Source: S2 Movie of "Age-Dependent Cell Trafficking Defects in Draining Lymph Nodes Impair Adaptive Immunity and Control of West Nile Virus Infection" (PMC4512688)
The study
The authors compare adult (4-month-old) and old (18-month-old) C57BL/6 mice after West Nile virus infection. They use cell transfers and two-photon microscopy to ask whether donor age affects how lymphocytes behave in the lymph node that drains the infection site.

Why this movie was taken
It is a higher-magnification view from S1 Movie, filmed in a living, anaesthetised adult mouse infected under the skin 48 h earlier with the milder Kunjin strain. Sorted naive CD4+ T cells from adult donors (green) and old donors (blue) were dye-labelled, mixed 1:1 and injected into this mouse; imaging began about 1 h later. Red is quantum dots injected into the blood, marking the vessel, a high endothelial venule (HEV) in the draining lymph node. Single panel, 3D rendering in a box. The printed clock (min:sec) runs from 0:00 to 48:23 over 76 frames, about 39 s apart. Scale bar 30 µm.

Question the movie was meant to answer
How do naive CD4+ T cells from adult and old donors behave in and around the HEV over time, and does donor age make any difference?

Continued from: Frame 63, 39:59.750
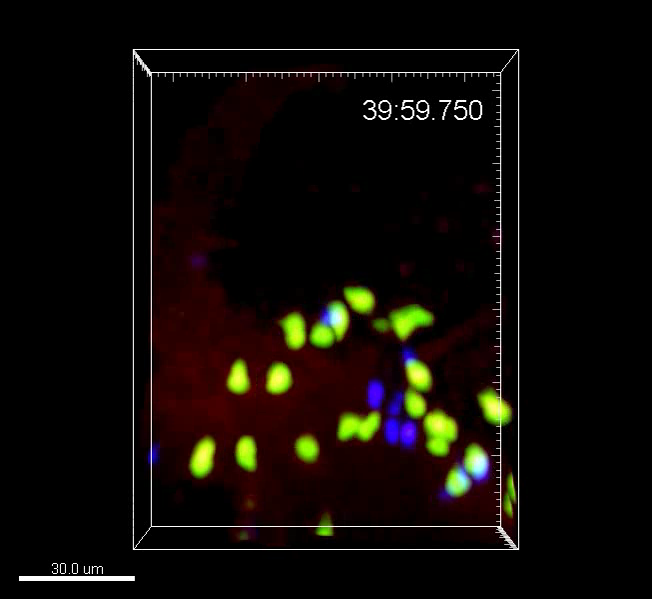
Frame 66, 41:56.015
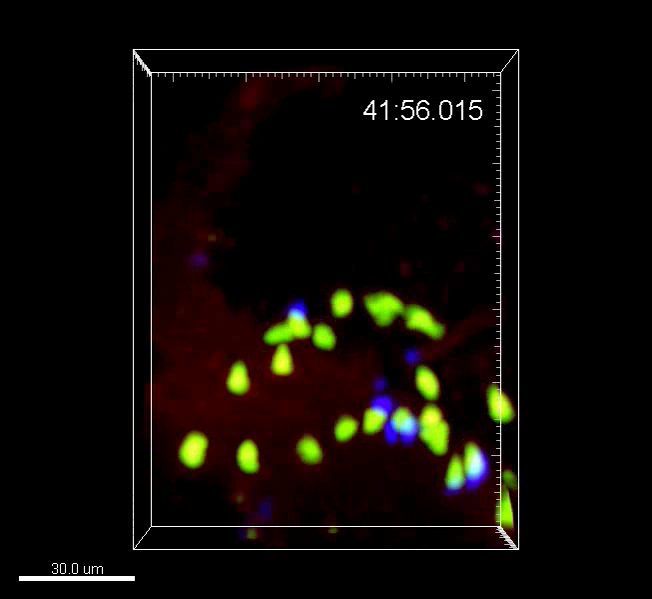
T cells of both ages keep searching the venule wall, and an old-donor cell again makes one of the clearer journeys. At the upper margin it leaves one adult-donor cell, passes between two others and overlaps the next, covering about 8 µm (4 µm/min). Its former partner instead shifts about 4 µm into the plasma-free area, so the two were not bound together.

The adult-donor cell beyond the plasma margin stretches, then travels about 7 µm along the margin toward the thin branch and ends broad and irregular, possibly overlapping the small dim cell there. This strengthens the case for a perivascular route over a dive into parenchyma.

Centrally, an adult-donor cell crawls about 5–6 µm onto two nearly stationary old-donor cells, while an adult-donor pair separates; pausing and crawling thus coexist in both groups. Dim spots over the narrower limb at 40:38 vanish by 41:17, as expected of a cell carried past in blood without arresting.

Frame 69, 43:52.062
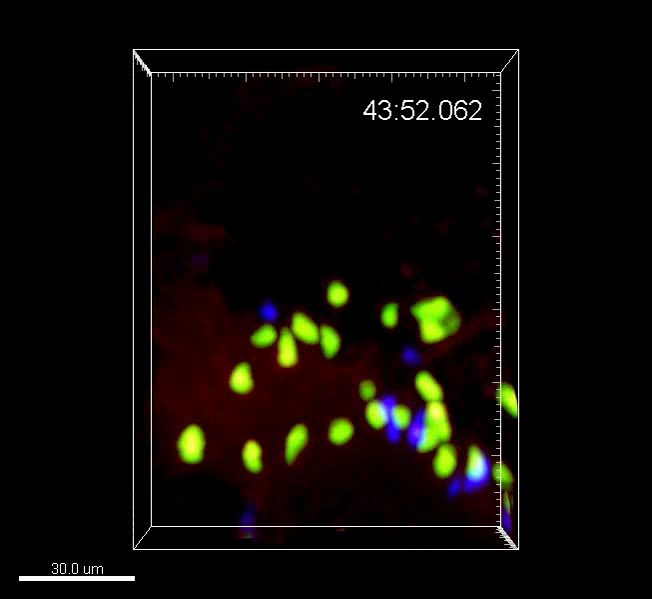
T cells of both ages keep crawling along the venule, and beyond the plasma margin the adult-donor cells deform most strongly. Two bodies there join into a hooked strand about 20 µm long by 42:34. By 43:52 a small cell is left behind while the rest gathers into a compact cluster near the thin branch. The broad body was therefore probably two overlapping cells, one of which stretched and moved about 12 µm (6 µm/min), as if squeezing through a narrow perivascular path. That fits travel along the vessel, but the exact compartment is unresolved.

At the upper margin, an old-donor cell elongates, leaves its adult-donor partner and covers about 7 µm (nearly 4 µm/min), while a central old-donor cell slides only about 3 µm onto adult-donor neighbours. Over the lower vessel, an adult-donor cell briefly extends a process, rounds up, then elongates and shifts about 4 µm the other way, probably repolarising. A small adult-donor signal brightens gradually beside the central group, more like emergence from depth than sudden capture.

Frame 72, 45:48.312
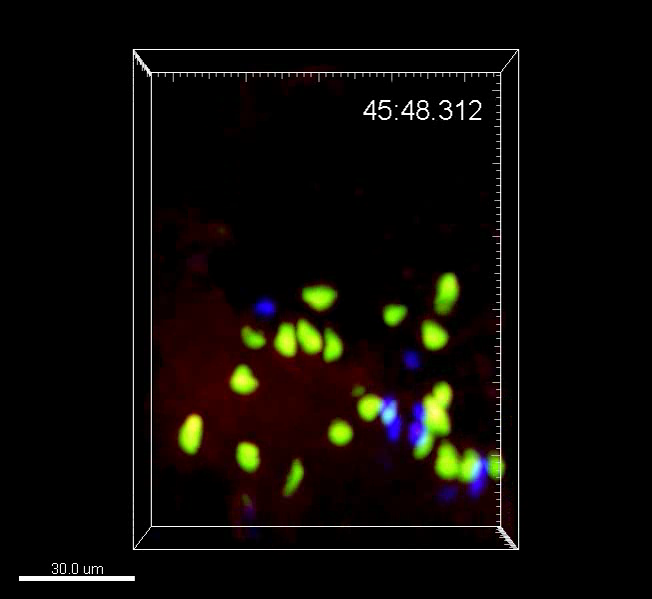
Adult-donor T cells beyond the plasma margin keep moving independently, and one now points away from the vessel. The compact cluster near the thin branch opens into two cells by 44:30. One stays near the margin, while the other elongates and moves about 6 µm outward by 45:09, then stops, ending roughly 11 µm from its neighbour. This polarised step is a fresh candidate for movement toward parenchyma, though its depth is unresolved. Another adult-donor cell outside the margin instead stretches along it and travels about 5 µm, so perivascular crawling probably continues too.

Near the lower edge, an adult-donor cell narrows and dims while moving about 9 µm (4–5 µm/min), probably changing depth. The small adult-donor signal beside the central group shrinks again, so its emergence was transient.

Old-donor cells are quieter, most shifting under 3 µm. Since they crawled 7–8 µm in earlier intervals, this looks like pausing rather than an age defect. Adult-donor cells slide onto or off several of them, again showing passing contact.

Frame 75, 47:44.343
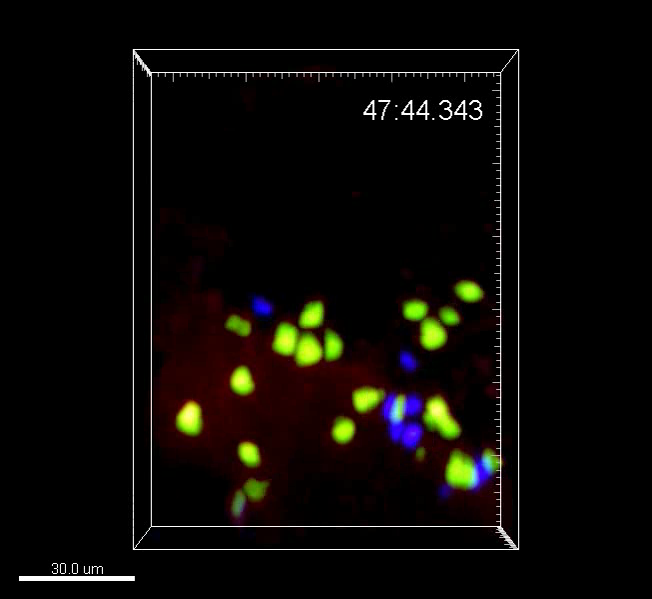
T cells are still sorting themselves along the venule, while one adult-donor cell ends up well away from it. The elongated adult-donor body outside the plasma margin separates into a bright cell and a smaller, dimmer one, so I had partly mistaken overlap for polarised stretching. The bright cell moves about 6 µm (3 µm/min), mostly alongside the thin plasma-filled branch, and this takes it from about 23 to nearly 30 µm from the broad vessel's margin. That is farther than a narrow perivascular space around the broad vessel would allow if it came from there, so it may be following the branch or have entered tissue; depth and origin are unresolved. Another adult-donor cell there turns, elongates and crawls about 5 µm back to the row at the margin, as expected of a cell still searching.

Near the lower edge, the narrow adult-donor cell travels another 10 µm (5 µm/min), broadening into an irregular, dim shape. Centrally, an adult-donor cell pushes out a short process toward its old-donor neighbours, probably a new leading edge, while another shrinks to a faint spot, its exit unproven.

Old-donor cells mostly shift 1–2 µm but remain attached; several adult-donor cells over the vessel are equally still, so pausing is not specific to age.

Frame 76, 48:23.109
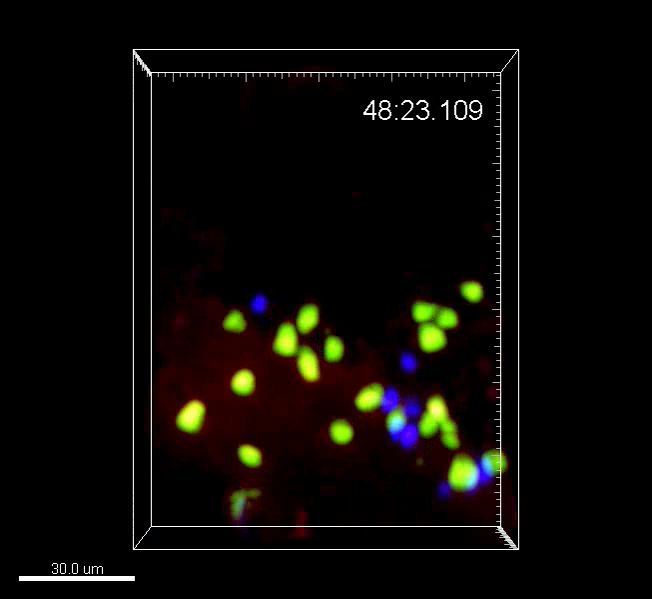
Recording ends with most T cells of both ages still held at the venule and searching it, with no wave of entry into parenchyma. In the upper row, one adult-donor cell leaves its neighbours, elongates and shifts about 4 µm back over the plasma-marked vessel (5–6 µm/min), so crawling remains bidirectional. Near the thin branch, three adult-donor cells draw together instead of dispersing, and a fourth lies nearly 30 µm from the broad vessel. The central adult-donor doublet opens into three bodies, again overlap rather than one stretched cell. The process I saw pushing toward old-donor neighbours was probably not a committed leading edge, since that cell is now a smooth oval.

Near the lower edge, the irregular adult-donor cell thins to a sliver, probably leaving the imaged depth. Old-donor cells shift about 1 µm or less but stay attached; the one nearest the branch is still about 6 µm outside the broad vessel's margin.

Overall, both ages were retained, paused and crawled at overlapping speeds, usually near 1 µm/min net over 2 min. Adult-donor cells were slightly faster (median about 1.3 against 1.0 µm/min) and went farther past the upper margin, which leans toward an age difference but is too little in one field to establish it. Crossing was never resolved.

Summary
A high endothelial venule (HEV) draws naive T cells from blood into the node. In other work they roll on PNAd, are activated by CCL21 through CCR7, grip through LFA-1, crawl and cross, often pausing in pockets within or beneath the endothelium [PMC8487881]; once outside the endothelium, T cells may crawl for many minutes in a perivascular channel at about 5 µm/min [PMC9715433]. Here recruitment was already under way at 0:00, with adult- and old-donor cells mostly over or along the broad vessel. Abrupt, lasting appearances (old-donor at 4:31 and 21:55, adult-donor near 38:03) suggest continued capture from blood; losses between two frames (an old-donor cell by 2:35, the long-parked adult-donor cell at 38:42) may be releases. Most held cells moved slowly, about 1 µm/min net over 2 min; those actively crawling reached 2–4 µm/min, with bursts near 6 µm/min, in independent directions and with temporary contacts. From about 34 min a few adult-donor cells moved beyond the plasma-marked margin. Some turned along it or came back, while others collected near the thin branch, one nearly 30 µm from the broad vessel at the end. By 48:23 roughly twenty adult-donor and eight or nine old-donor bodies are visible, against about fifteen and five at the start. This rise is local: the wider view of the same vessel (S1 Movie) shows no clear overall increase, so cells may have gathered here by crawling as well as by capture. Crossing was never resolved.

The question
Partly answered. Naive CD4+ T cells of both ages stayed at the HEV, paused and crawled at overlapping speeds. Old-donor cells travelled steadily between 29:01 and 36:07 and at 41:56–43:52; both ages included nearly still cells, as at 29:01 and 47:44. Old cells are therefore not immobile, but a modest deficit is possible: median net speed over 2 min was about 1.3 µm/min for adult-donor and 1.0 for old-donor cells here, too few to separate, and the wider S1 view leans the same way more clearly (about 1.4 against 1.05). Onward movement leans that way too. Adult-donor cells made the longest moves past the upper margin (36:07–48:23), ending 14 to nearly 30 µm from the broad vessel near the thin branch, whereas the old-donor cell clearest outside stayed within about 8 µm of it. Old cells were few, and whether any cell crossed is unresolved. Recruitment looks less unequal than this field suggests: adult-donor cells outnumber old-donor cells here, but the wider view starts near parity. One mouse and one vessel cannot establish either a defect or equality.

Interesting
1. T cells concentrate on the broad vessel, while its plasma-filled narrower limb holds few (0:00–39:59). Narrowness alone is unlikely to explain this, because another side limb in the wider S1 view holds many cells of both ages. Adhesive or chemokine specialisation may change along the vessel; flow could also explain it. Moderately sure of the pattern, unsure of the cause. Test: map PNAd, CCL21 and ICAM-1 while measuring flow.

2. Several old-donor cells gather and linger at one central site (29:01, 39:59, 48:23). It may be an endothelial or perivascular pocket with slower release of old cells, or chance, since adult-donor cells mingle there. Low confidence. Test: label endothelium and basement membrane, measure dwell times across many HEVs and swap the dyes.

3. Plasma signal fades from the first minutes, to about a quarter over the broad vessel by 48:23, when the narrower limb is lost, without obvious tissue build-up. T cells stay bright, so a general loss of signal or drift out of depth is less likely than quantum-dot clearance or bleaching; reduced perfusion is possible. Sure of the fading only; it weakens late judgements of the vessel margin. Test: reinject tracer and track flow alongside a stable endothelial label.

